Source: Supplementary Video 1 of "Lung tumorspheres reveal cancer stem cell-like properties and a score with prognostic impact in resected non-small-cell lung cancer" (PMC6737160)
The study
The authors grow tumour cells from surgical lung cancer samples, and lung cancer cell lines, either as adherent layers or as tumorspheres (balls of cells in suspension, in serum-free medium), and test whether the tumorspheres have properties expected of cancer stem-like cells.

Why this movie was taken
It belongs to the cell invasion assay. Cells were kept 12 h in tumorsphere medium with 0.2% methylcellulose in a non-adhesive convex environment, then the tumorspheres were mixed with collagen matrix (2.5 mg/ml) and incubated 30 min at 37 °C before imaging. Single panel, greyscale transmitted-light view; no fluorescent marker or drug treatment is mentioned. Part of one tumorsphere is in view, at lower right. The methods give mosaic images every 30 min over 20 h on a Zeiss AxioObserver Z1; no clock is printed, and it is unsure that the file covers the full 20 h. The patient or cell line is not stated. Scale bar 100 µm.

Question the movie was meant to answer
How do the cells of a tumorsphere behave in the surrounding collagen over time?

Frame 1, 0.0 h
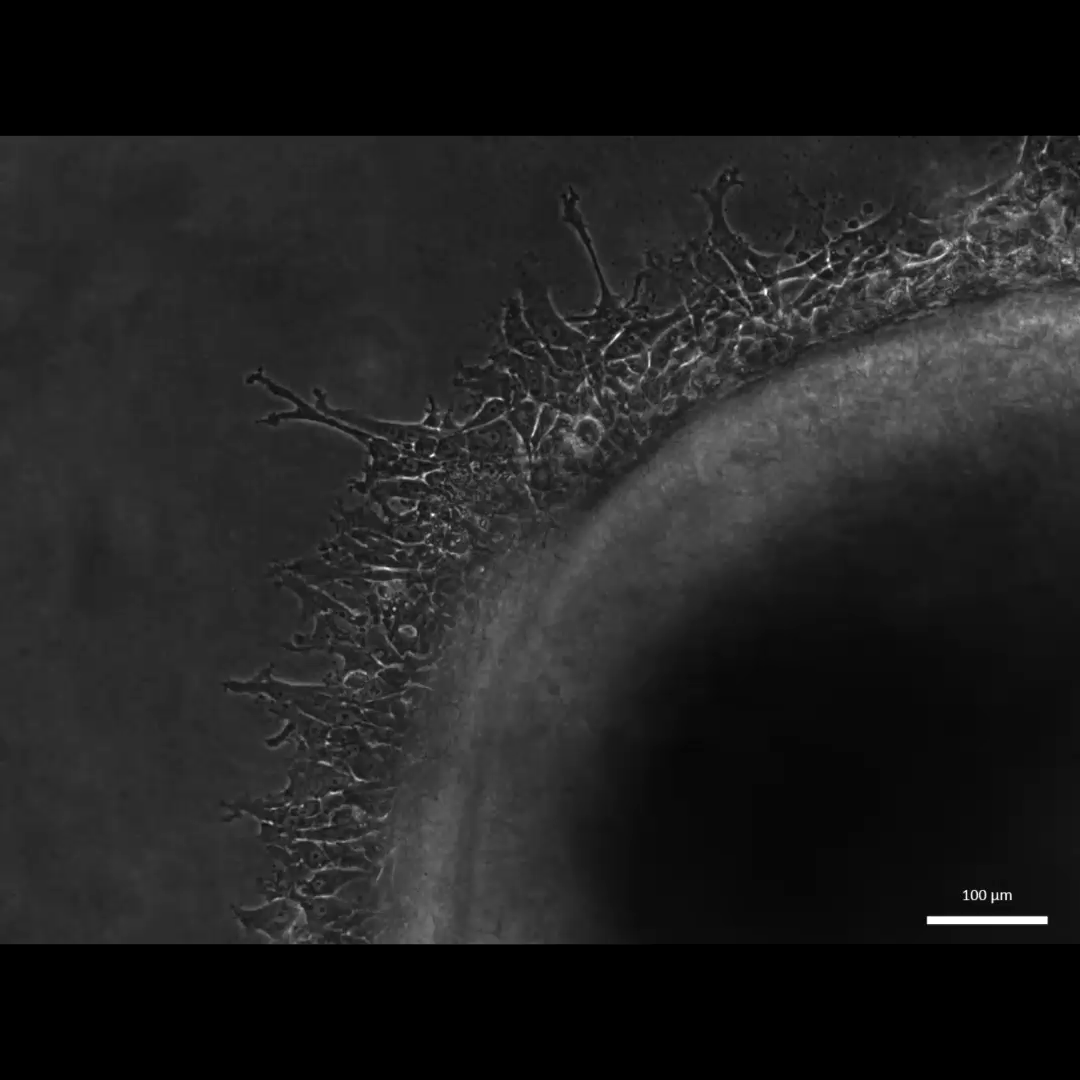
A tumorsphere is a compact ball of lung tumour cells held together by cell-cell adhesion, here embedded in fibrillar collagen I-type matrix (probably; the type is not stated) that stands in for the stroma around a tumour. In other tumour spheroids, rim cells grip collagen through integrins, push out actin-rich protrusions, pull with actomyosin and often cut fibres with proteases such as MT1-MMP; leaders can open tracks that followers use. The assay asks whether these cells leave the sphere, how far they go, and whether they travel singly or still attached.

Outgrowth is already well under way. Elongated, branching cells form a dense, largely radial fringe roughly 100 µm or more deep around the visible rim, and a few leader-like cells or strands reach farther, with forked tips that probably probe the matrix. Most of the fringe looks continuous with the sphere, which fits collective or chain-like invasion, though contacts cannot be resolved. So much outgrowth is hard to explain by 30 min in collagen, so the file probably starts later. Some cells may also be spreading along the dish surface, since the fringe lies in one sharp plane. The core is dark because thick tissue blocks light, which does not by itself show necrosis.

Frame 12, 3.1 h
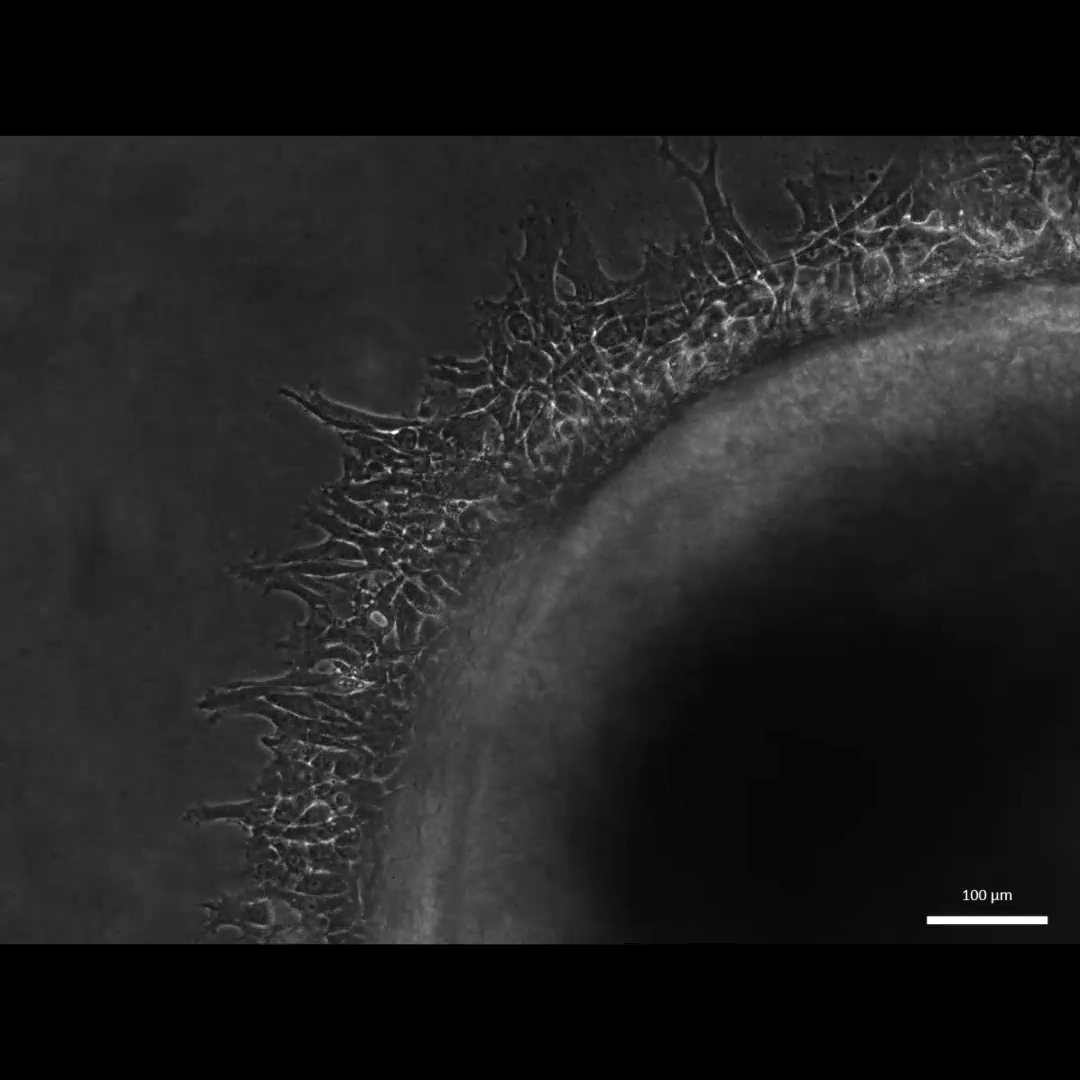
The invading front advances as a connected population whose leaders take turns, rather than as single escaping cells. Along the sphere's flank, several pointed tips move roughly 20-30 µm outward, about 7-10 µm per hour, and the bulk of the fringe behind them moves outward by about 15-17 µm, so followers are moving too. One forked leader above thickens its stalk and extends past the field edge, while its longest neighbour loses its fork and pulls back about 30 µm. Another slender spike loses its lead as broader cells fill in beside it.

Such turnover probably reflects competition between Rac-driven protrusion and actomyosin pulling at adhesions that hold or slip; collagen displacement and proteolysis are not visible. Behind one flank leader, a rounded cell breaks up within about 0.8 h into a cluster of small bright beads, which suggests blebbing and death inside the living front. The large rounded cell in the upper fringe is no longer recognisable by about 1.1 h; it could have respread, divided or left focus. I see no clear detachment into the gel, which strengthens the collective reading, although growth along the dish surface remains possible.

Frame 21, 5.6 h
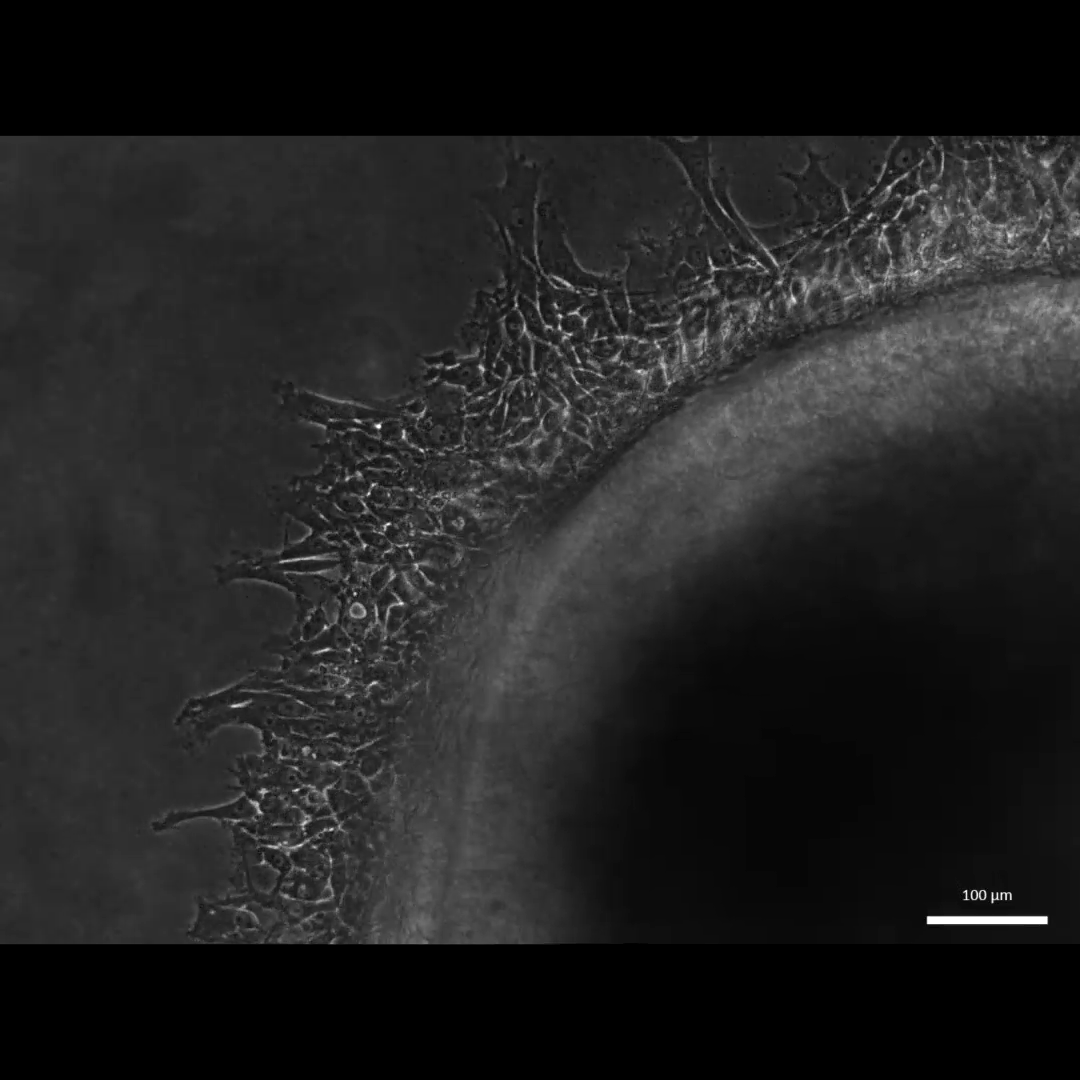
The tumour cells keep invading as an attached front, but individual leaders advance in bursts. Above the shoulder, a broad outgrowth hardly lengthens until about 3.7 h, then reaches roughly 40 µm farther by 5.1 h, starting as a faint, thin sheet, with elongated cells lined up behind it. On the flank, two leaders gain about 20-30 µm more steadily, while the shoulder strand that pulled back earlier barely moves. A pause then surge probably means the tip gained firm adhesion or found an easier path, letting protrusion outrun contraction.

Smooth concave margins between leaders fit actomyosin tension strung between adhesion points, so the sheet is probably being pulled as well as crawling. The compact bright cell rides outward another 15-20 µm and becomes rounder; staying compact this long argues against ordinary mitosis, so it may be a poorly attached or dying passenger. I still see no clear detachment.

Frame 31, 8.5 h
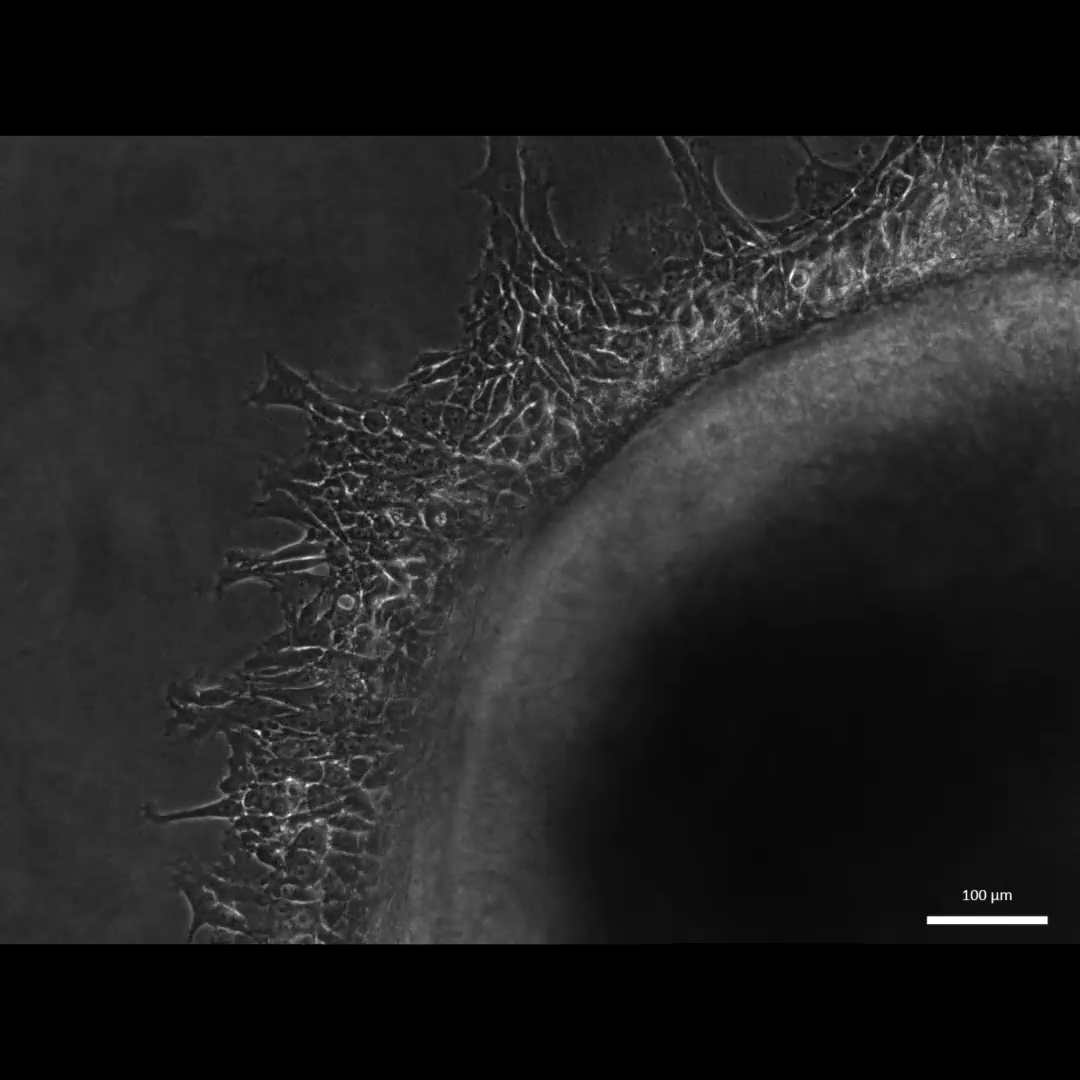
The tumour cells are now reinforcing the territory they hold rather than lengthening it quickly. Flank leaders gain roughly 10 µm or less in nearly 3 h, while their tips stay planted and split into several points; the front's average edge still gains about 12 µm because cells fill the bays. The shoulder strand that had pulled back gains about 20 µm and broadens into a fan, and the tall outgrowth above it passes out of the field by about 7.0 h. Behind the leaders, shoulder cells change from a mesh to long parallel rows aimed at the tall outgrowth, as expected if traction aligns neighbours and perhaps the unseen collagen.

The sphere's rim also creeps outward by about 8 µm. The flank moves sideways and the upper rim moves up, so this is radial spreading and not a shift of the field; the sphere is probably flattening or feeding cells into the fringe. Near the top, a smooth concave edge now spans neighbouring strands, supporting tension between anchored cells.

Large rounded cells appear within the fringe. One beside the compact bright cell is round at 7.0-7.6 h but not at 8.5 h, brief enough to fit mitosis, although no daughters are resolved; another, in the shoulder strand, stays round from 6.5 h to 8.5 h. Proliferation may therefore add to migration. I still see no clear detachment.

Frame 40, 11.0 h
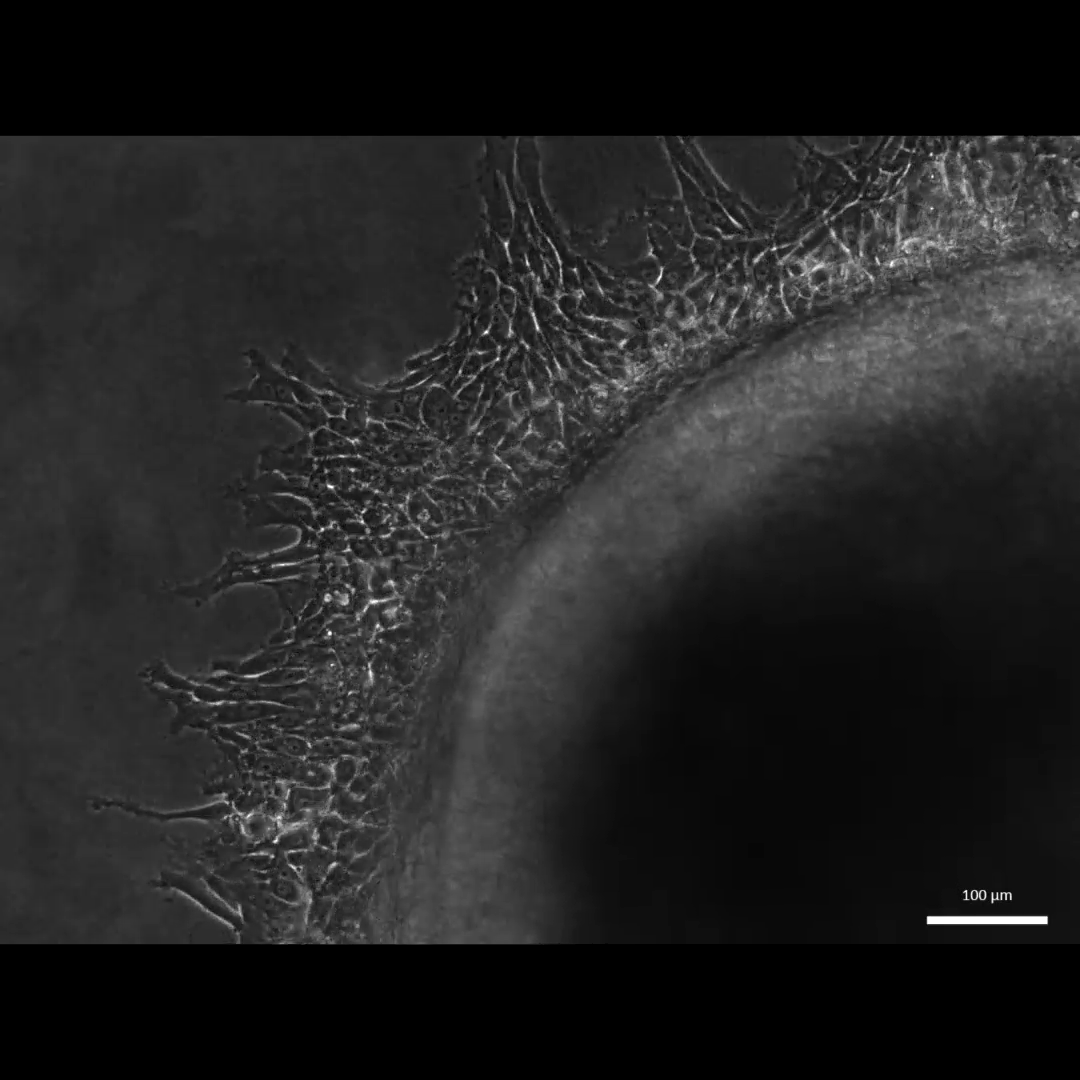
The tumour cells swing back from reinforcing to advancing, mainly by extending leaders. The slender flank spike gains roughly 20 µm by 9.9 h, reaches about 25 µm farther by 10.4 h and then stalls. Its base scarcely moves, so this is a thin process stretching ahead of its cell body, probably with actin and microtubules outpacing rear contraction. The upper flank strand sends a thin process about 30-35 µm ahead, mostly late, while the broad strand between them and the shoulder strand gain nearer 20 µm with followers lined up behind.

At the shoulder, cell rows converge on the tall outgrowth's base, suggesting it draws on a wide catchment. Neighbouring cells fill the bays between upper strands, and the sphere's edge creeps outward again by about 8 µm, consistent with feeding or flattening.

The compact bright cell loses its smooth outline by 9.0 h and is a cluster of small bright bodies by 11.0 h, favouring death over division, though neither is proven. The rounded shoulder-strand cell keeps its outline until about 9.9 h, over 3 h in all and long for an ordinary mitosis, and is then no longer recognisable. I still see no clear detachment.

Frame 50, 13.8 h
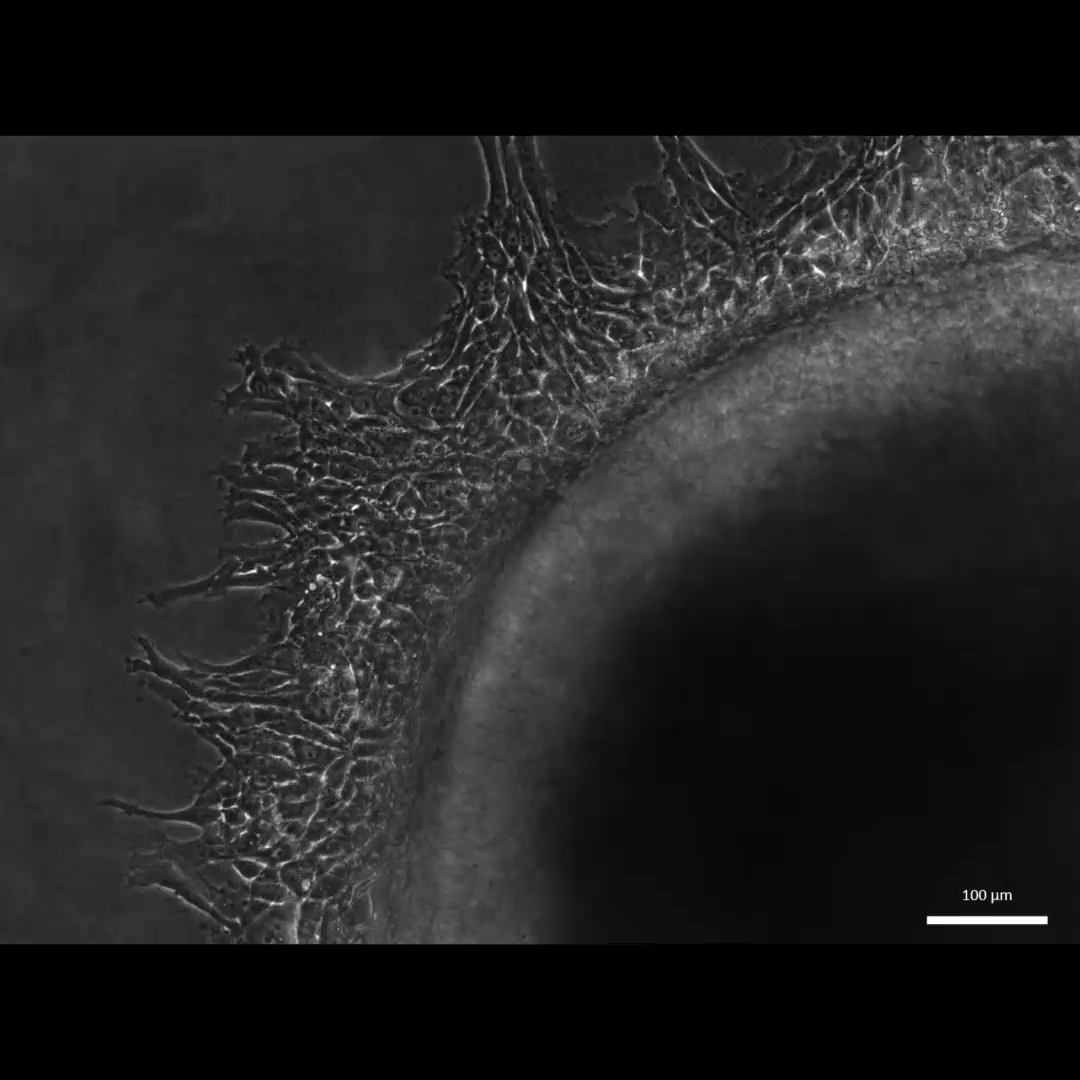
The tumour cells keep advancing at an undiminished average pace, with bodies catching up to some processes laid down earlier. The front's mean edge on the flank gains about 17 µm, as much as in the previous interval. The slender flank spike's tip slips back about 10 µm while its base advances roughly 20-25 µm, so the process shortens, as expected when an adhesion near the tip mostly holds and actomyosin draws the rear forward. The upper flank strand gains about 20-30 µm as its thin process thickens, and the lowest leader about 20 µm; the forked broad strand gains nearer 15, and the shoulder strand less than 10. Below the shoulder, cells line up in outward-pointing rows and crowd the bays, leaving small oval gaps.

In the upper fringe, a cell is clearly round by 12.4 h and still round at 13.2 h, but not at 13.8 h, when a bright seam crosses its place with a flattened cell area on either side. That timing and shape fit mitosis and strengthen the case for division within the front, although I cannot resolve two nuclei.

The bright bodies from the compact cell spread apart and move outward, which supports fragmentation and passive transport. The sphere's edge creeps out again by about 8 µm, and I still see no clear detachment.

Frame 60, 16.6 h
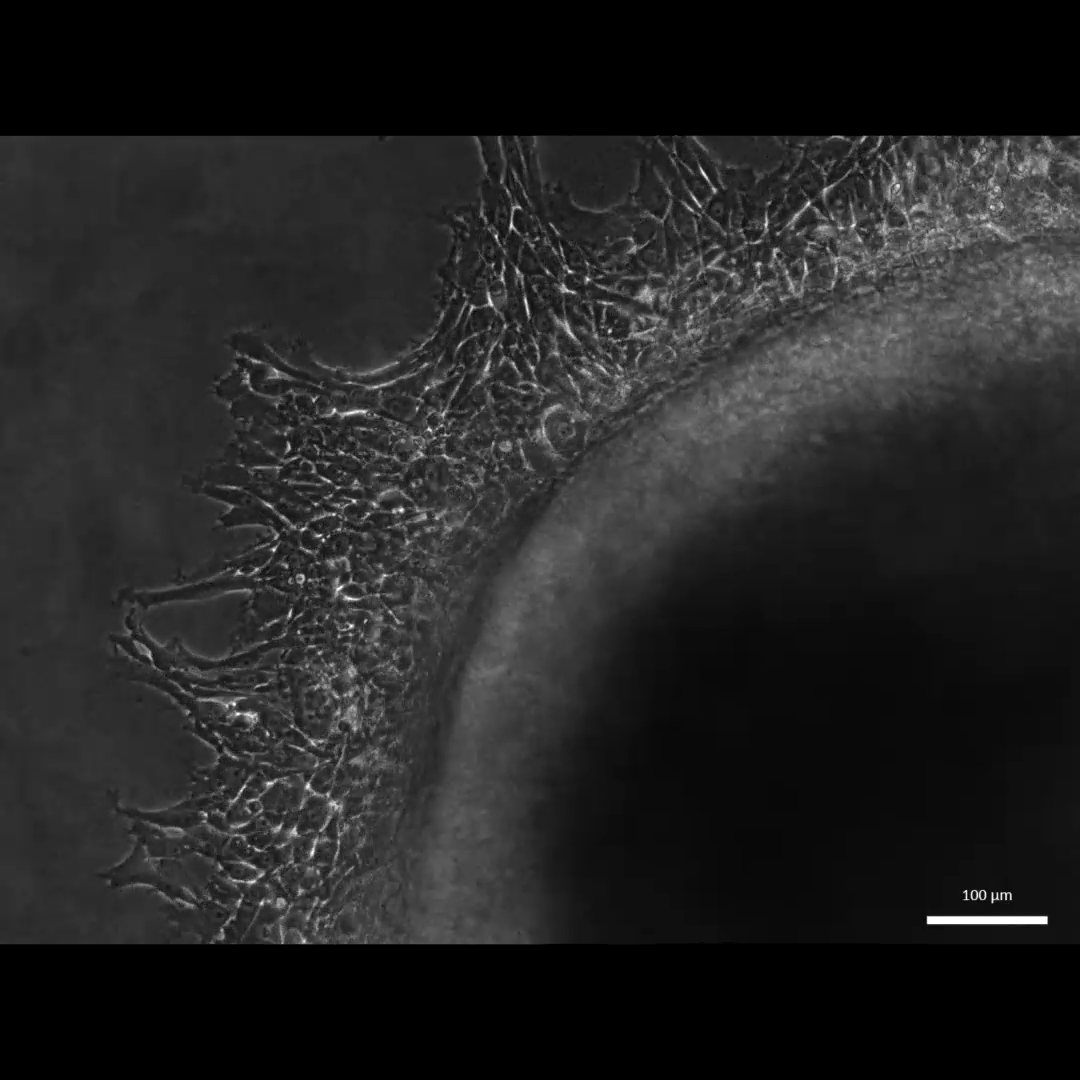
The tumour cells continue a mixed advance, with some leaders extending while others lose their hold. On the flank, the slender spike pulls back about 15 µm by 14.4 h, then regains about half; the lowest leader broadens and gains roughly 20 µm. This fits adhesion slip followed by renewed protrusion. Higher up, the broad and upper strands gain about 15-20 µm and their tips converge until, at 16.6 h, a thin arm from one seems to touch the other and nearly encloses a bay. If they join, cells could bridge the gap and close it. The shoulder strand barely lengthens.

Behind the broad strand, a cell rounds up at 15.2-15.8 h, but by 16.6 h it has collapsed into a bright, irregular mass. That ending looks more like blebbing and death than a clean division, so rounding alone should not be counted as proliferation.

Beside the sphere's rim, a large cell about 40 µm across becomes distinct by 15.2 h, with a visible nucleus and a bright curved border. Its nucleus was faintly present earlier, so it is probably spreading or emerging from under the thick rim; a giant polyploid cell or cell engulfment is also possible, although the nucleus looks no larger than others in the fringe. The rim creeps outward only about 5 µm, and I still see no clear detachment.

